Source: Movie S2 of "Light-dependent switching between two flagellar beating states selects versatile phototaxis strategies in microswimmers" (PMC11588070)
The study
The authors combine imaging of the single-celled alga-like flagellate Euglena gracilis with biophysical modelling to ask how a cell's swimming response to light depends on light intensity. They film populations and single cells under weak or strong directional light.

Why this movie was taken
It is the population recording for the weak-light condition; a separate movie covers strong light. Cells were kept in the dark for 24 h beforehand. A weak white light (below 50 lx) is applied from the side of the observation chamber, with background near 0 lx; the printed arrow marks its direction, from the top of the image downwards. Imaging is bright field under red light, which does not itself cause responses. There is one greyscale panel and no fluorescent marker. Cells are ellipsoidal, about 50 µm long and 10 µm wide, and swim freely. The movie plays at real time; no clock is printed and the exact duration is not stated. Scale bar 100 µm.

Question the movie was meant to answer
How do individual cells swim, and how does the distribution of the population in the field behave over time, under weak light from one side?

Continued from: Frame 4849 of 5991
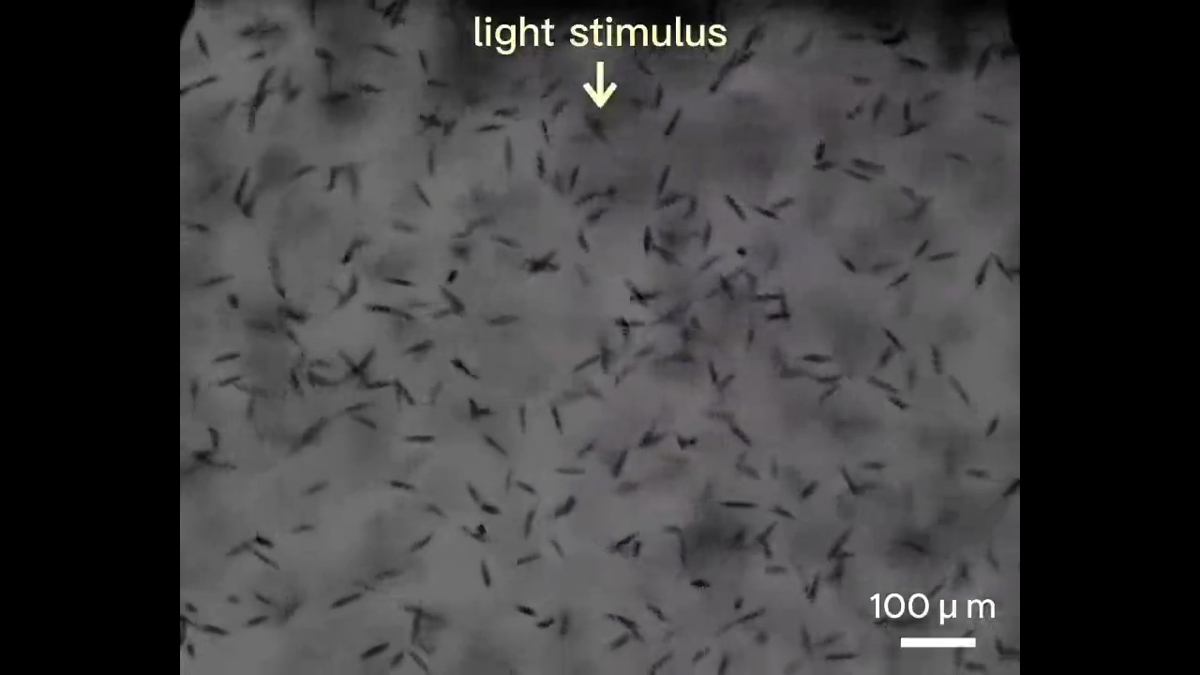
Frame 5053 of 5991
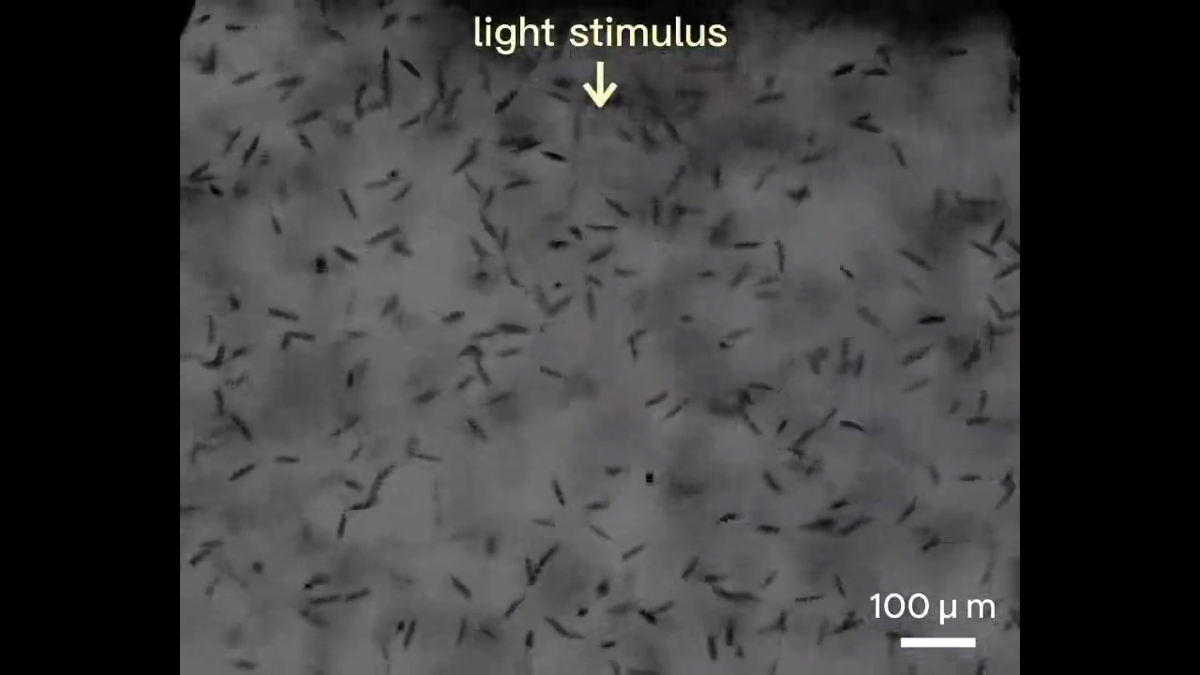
The in-focus population stops growing and loosens: the midfield crowd breaks up early, numbers hold near 205, then settle near 192. The last influx was therefore a temporary surge in this layer. A looser group forms on one flank of the far half and also disperses, leaving cells in both halves with a sparse patch near the beam axis in the far half.

The pull toward the light continues underneath this. About 59% of the cells that can be followed have a component toward the source, and the blurred crowd at the lit edge stays deep and darkens slightly, mainly on one flank. Weak light is thus maintaining a gathering at the wall nearest the source, while the cells in focus across the field stay mixed.

Slender bodies still point in mixed directions, so photoreceptor-driven steering is a weak bias on wandering paths. A few short, dark profiles come and go, probably swimmers turning end-on, unlike the short body on one flank, which remains fixed. The shadow beside the beam axis persists where the fixed chamber mark lies, with out-of-focus cells changing its outline.

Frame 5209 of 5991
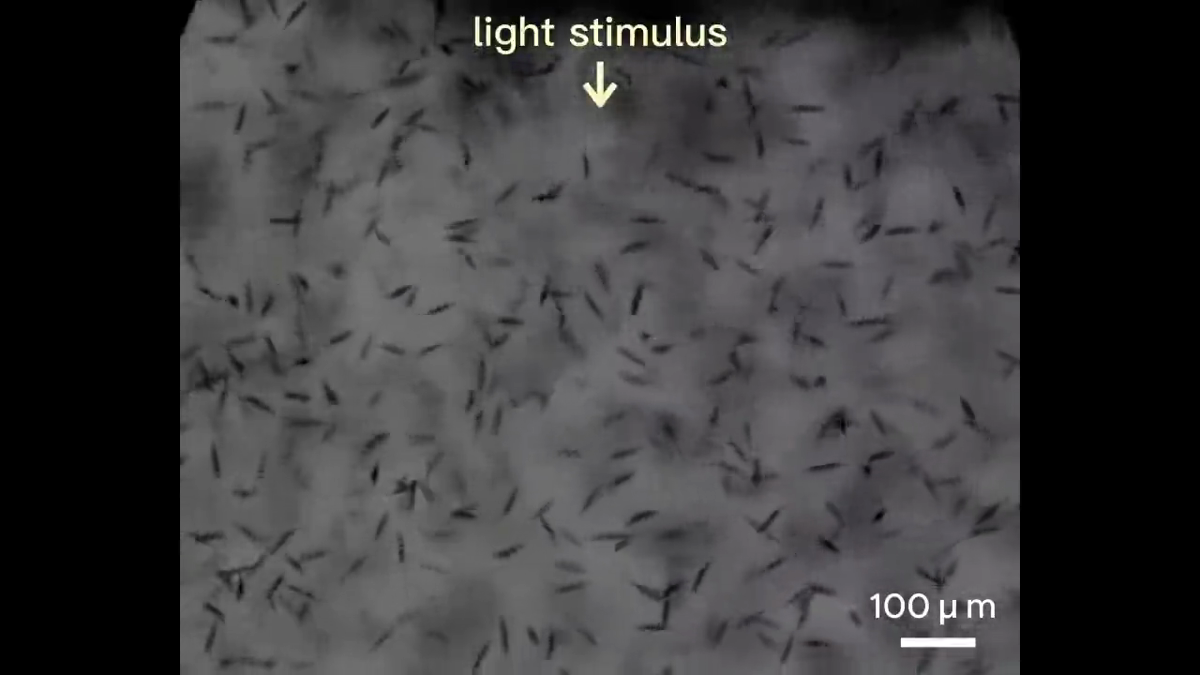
The population recovers part of its thinning: cells in focus go from about 192 to 200, with fluctuations and no further clear rise. The sparse patch near the beam axis in the far half fills in. Cells probably enter from the sides and from other depths, since blurred bodies remain plentiful.

About 62% of the swimmers that can be followed have a component toward the light, so the recruiting bias is still present. The blurred crowd at the lit edge deepens slightly, chiefly on one flank, while the in-focus cells stay almost evenly spread between near and far parts. Cells collecting at the edge are probably lost from view into that dark layer, which would keep the visible field level. A group beside the beam axis in the lit half disperses, and the later knots lie along one flank, around midfield and into the far half.

Slender bodies keep mixed headings, so photoreceptor signals bias individual turns rather than aligning cells. Close pairs and star-like groups soon separate, favouring crossings over adhesion. The short body on one flank is crossed by swimmers but keeps its place.

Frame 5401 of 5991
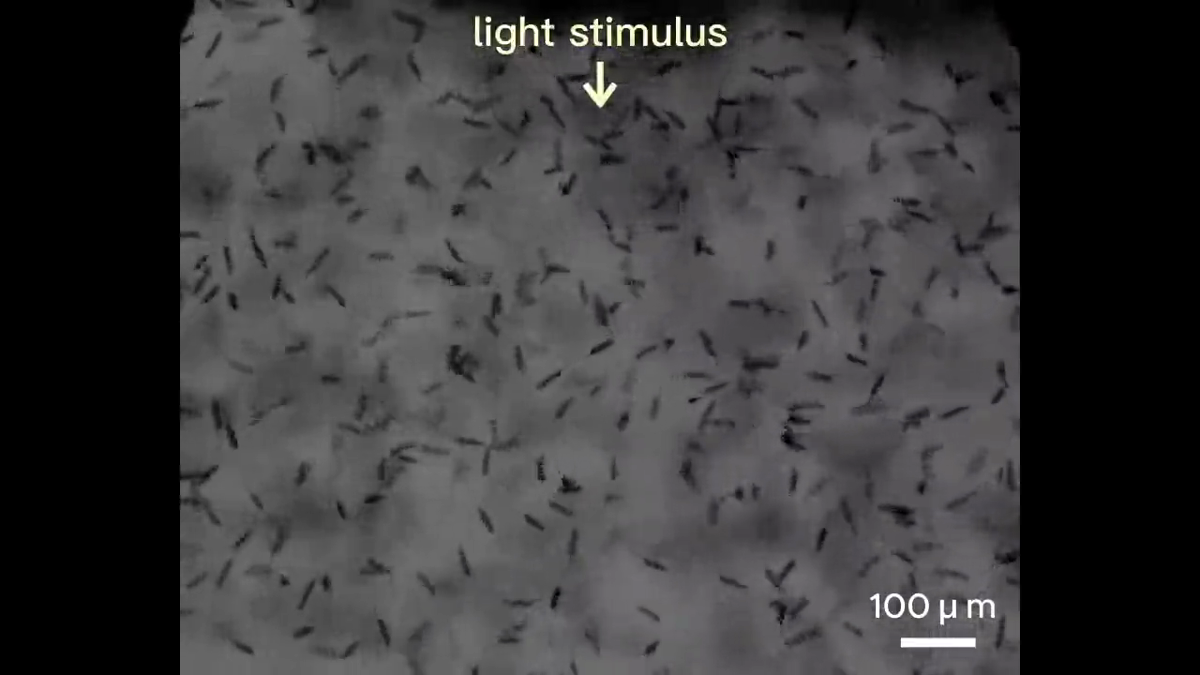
The in-focus population leans modestly toward the light while total numbers stay near 200, with a brief peak around midway. The densest groups first lie from midfield into the far half, then spread out. By the end the lit part and midfield are fuller than the far part, and the far edge near the beam axis is thinner.

Positive phototaxis probably contributes, because about 62% of swimmers that can be followed have a component toward the source, and the deep, blurred crowd at the lit edge persists. The lean among focused cells is small and similar ones have come and gone, so exchange with other depths also shapes it.

Cell bodies stay mostly slender with mixed headings, so photoreceptor-driven steering is still a weak bias on individual turns. Knots and cross-shaped groups come and go, again suggesting crossing paths; the ragged or bent outlines are partly compression, so they are weak evidence for body bending. Shadows move across the beam axis and change shape over the fixed mark in the lit half, so swimmers are also crowding at other depths.

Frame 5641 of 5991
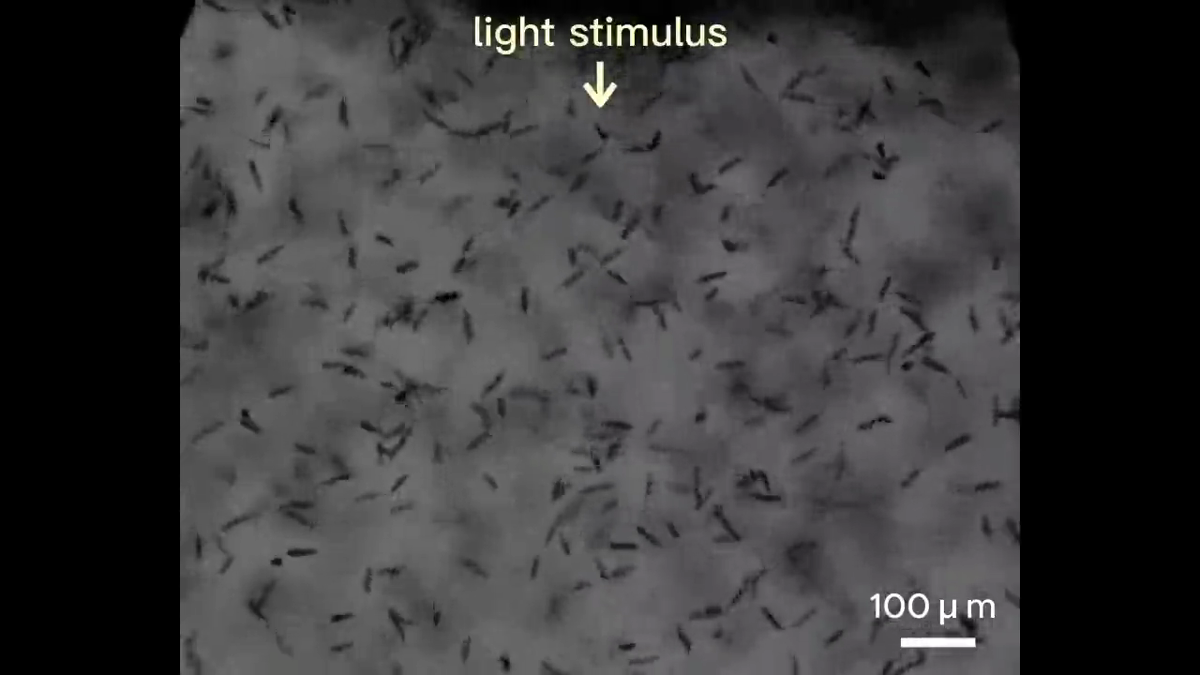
The population first reaches its fullest field so far, about 220 cells in focus, with the lit part the densest, and then thins to about 196. By the end the area just below the source is sparser among focused cells, and swimmers are spread from midfield into the far half.

The thinning is probably a change of depth more than a departure. The blurred crowd at the lit edge deepens again as in-focus numbers fall, especially on one flank, and midfield darkens slightly too. About 58% of swimmers that can be followed still have a component toward the source. The loss of the in-focus lean is therefore compatible with continued gathering against the near wall, where single cells can no longer be resolved.

Out-of-focus shadows relocate over the field: they are strong in the lit half, then darken in the far half, and later break into separate patches, as mobile crowds at other depths would. Bodies remain slender with mixed headings, so flagellar swimming continues with steering too weak or variable to align the cells. Chains and knots near the lit side soon dissolve, again favouring chance overlaps over adhesion.

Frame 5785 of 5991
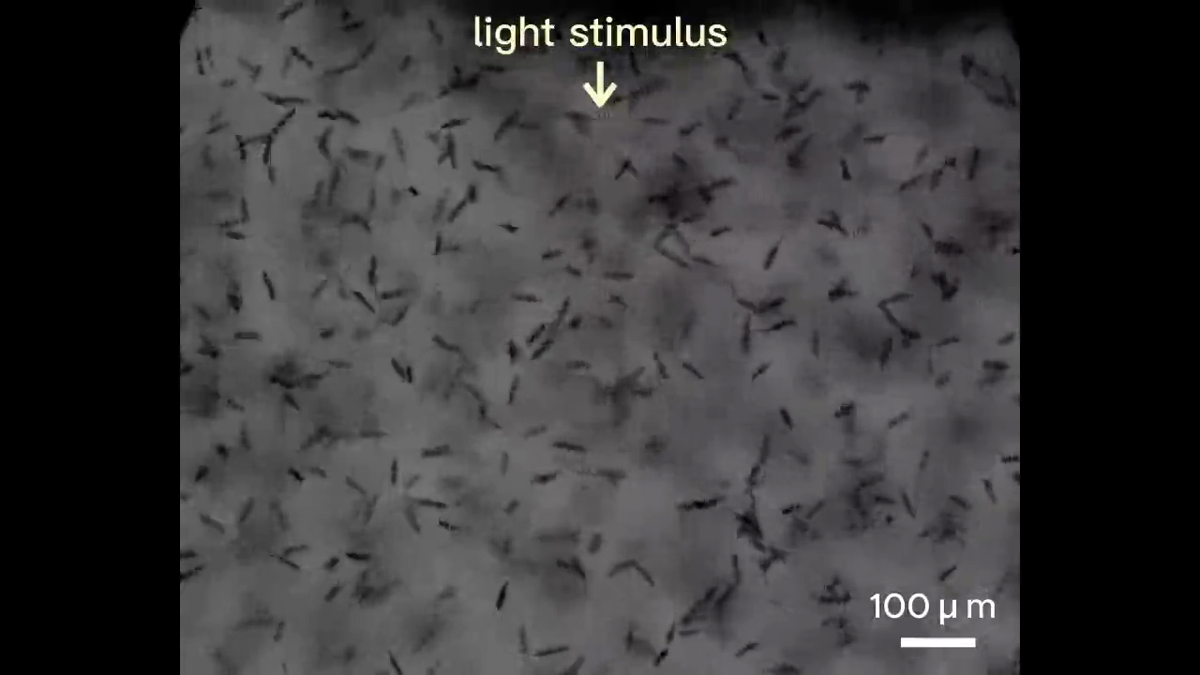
The population refills, so the late thinning was brief: cells in focus return from about 196 to 210, most of it late in the interval. Both the lit and the far parts gain, and the flank of the lit half that had been sparse fills again.

This even refilling is not by itself a sign of phototaxis, and only about 54% of swimmers that can be followed have a component toward the source, a slight lean that is hard to measure in so crowded a field. The blurred crowd at the lit edge nevertheless deepens further, so cells continue to collect beside the wall nearest the light.

An out-of-focus shadow in the lit half starts this phase on one side of the beam axis and ends darkest on the other, favouring a mobile crowd at another depth in addition to the fixed mark there. Cell bodies stay slender and their headings mixed, so the flagella are probably still propelling them, with photoreceptor signals at most biasing individual turns. A chain of cells in the far half late on is probably swimmers overlapping, since earlier chains and knots have dissolved.

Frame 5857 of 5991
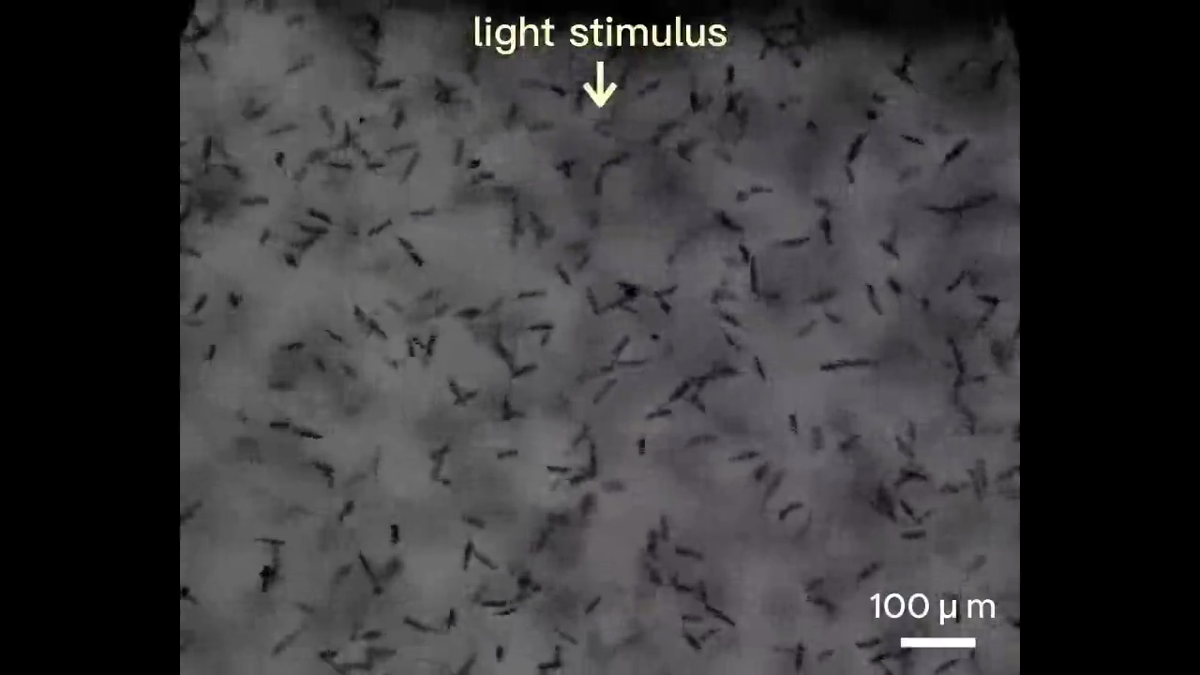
The in-focus population thins slightly, from about 210 to 194, and the loss is mostly in midfield and the far half. The lit part stays as full as before, so the field now leans more toward the light than in the previous phase. A looser area opens around midfield on one flank.

The blurred crowd along the lit edge keeps its depth, so the gathering nearest the source is sustained. Swimmers that can be followed lean toward the source, though too few are followed in this short phase to fix the size of the bias. Weak light is probably sustaining both the edge crowd and a dense, mixing population in front of it.

The chain in the far half breaks up early, and a star-like group on the midfield flank appears and dissolves, supporting overlapping swimmers over adhesion. The compact shadow in the lit half loosens and spreads, as an out-of-focus crowd would, although a broad shift in image tone makes this less certain. Slender bodies keep mixed headings, so photoreceptor-driven turning still does not produce common alignment.

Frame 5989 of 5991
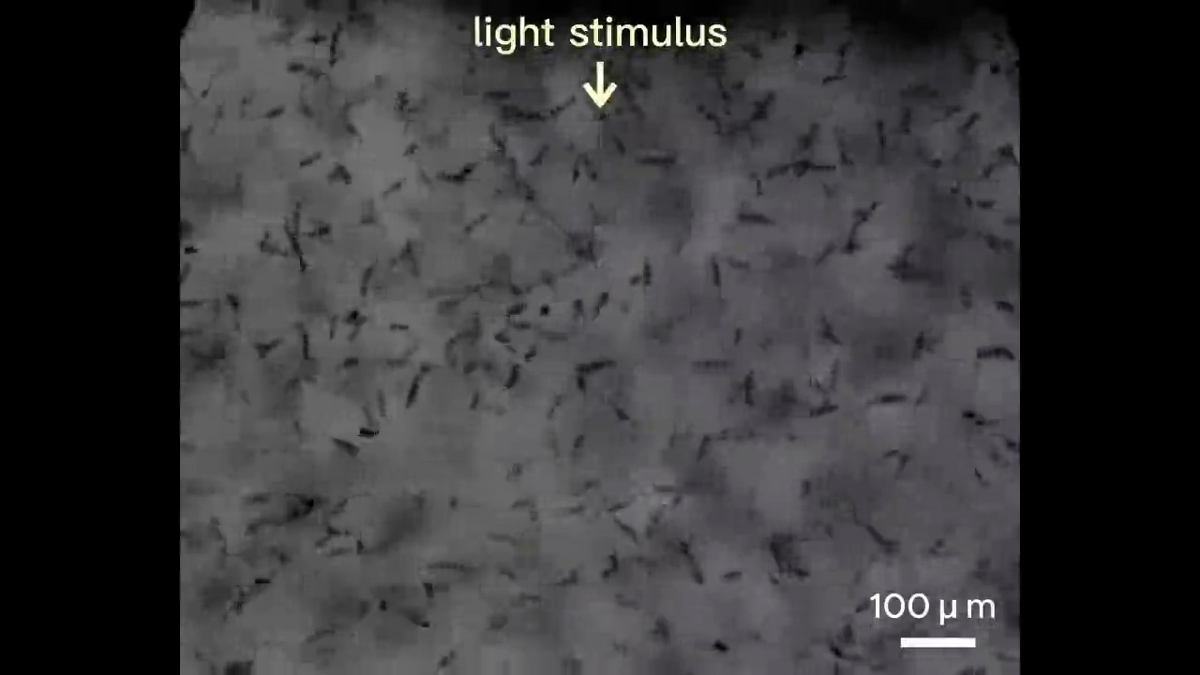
The population ends crowded and mixing across the field, with a dense gathering at the wall nearest the light. Numbers in focus stay near 195-200, and the lit part remains moderately fuller than the far part, which is thinnest on one flank. Swimmers keep exchanging places, and heavier compression at the end hides faint cells and makes headings unreliable, so the small heading bias here cannot be judged.

Star- and cross-shaped groups on one flank form and dissolve within the interval, again favouring crossings over adhesion. Out-of-focus shadows shift between the lit and far halves, as mobile crowds at other depths would. Slender bodies keep mixed headings.

Over the whole movie, two changes last. The field fills roughly fivefold, and the edge next to the source darkens to about two-fifths of its starting brightness, against about three-quarters at midfield, as cells pack there out of focus. With a persistent excess of headings toward the source, this is positive phototaxis: weak, photoreceptor-driven turning biases that gather the population without aligning it. Without a dark control, attraction to the wall itself could add to the edge crowd.

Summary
*Euglena gracilis* cells swim with an anterior flagellum. From other work, they sense light direction as the rolling body unevenly exposes a photoreceptor beside the eyespot, and the signal alters the beat to turn the cell (PMC9986316).

At frame 1 the dark-kept cells are sparse and scattered, about 35 in focus. The field then fills roughly fivefold: about 90 cells by frame 1513, 160 by 3025, a pause to 3781, a slower rise to about 200 by 4849, and fluctuations around that level to the end. This is too fast for division, so swimmers are entering from neighbouring areas and depths.

Cells advance just over a body length (about 60 µm) every ten frames, along straight or gently curving paths. Headings are mixed, but usually 55-65% have a component toward the light, and crosswise swimmers tend to curve toward it for most of the movie. A blurred, flickering dark layer of cells builds along the edge nearest the source, mainly between frames 750 and 3400, and stays. In-focus groups elsewhere form and disperse within an interval.

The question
The movie answers this for population and individuals. Individuals show positive phototaxis as a weak bias rather than alignment: the lean toward the light is present from the first several hundred frames, and cells going toward and away swim equally fast, so a current is not responsible. In the companion strong-light recording, cells instead align and about 90% head away.

For the population, frames 1, 1513, 3025 and 5401 show enrichment of the field and thickening of the layer at the lit edge. That edge falls to about two-fifths of its starting brightness, against three-quarters at midfield. Among focused cells the gradient is slight: from about frame 1000 the lit part averages 2-24% fuller than the far part, varying between intervals.

Limits remain. There is no dark control, so wall-seeking could add to the layer. Flagella, body roll and helices are not resolved, sharp turns are under-represented in the followed paths, and crowding and compression weaken directions late on.

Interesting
1. A slight bias in heading is enough to build a dense gathering. Each cell may make small turns whose average favours the light, unlike the strong alignment seen away from strong light. The pattern is fairly certain, its mechanism is not. High-speed tracking of single cells through a light step would show whether they turn continuously or reorient in discrete events; darkness and a reversed source would test the cause.

2. Headings favour a direction oblique to the beam, and the edge layer is thickest on that same flank. The light may not arrive exactly along the arrow, cells may approach at an angle set by their helical steering, or scattered light from the crowd may matter. I am fairly confident of the obliquity, not of its cause. Measure the light field in the chamber and repeat with the source rotated.

3. Two features never move: a short, dark body on one flank, in the same place and orientation from first frame to last, and a streaked shadow beside the beam axis. The body is probably a dead or attached cell, or debris, and the shadow a chamber mark. Moving shadows over them are probably crowds at other depths. Imaging several depths would show how many cells gather outside the focal plane.

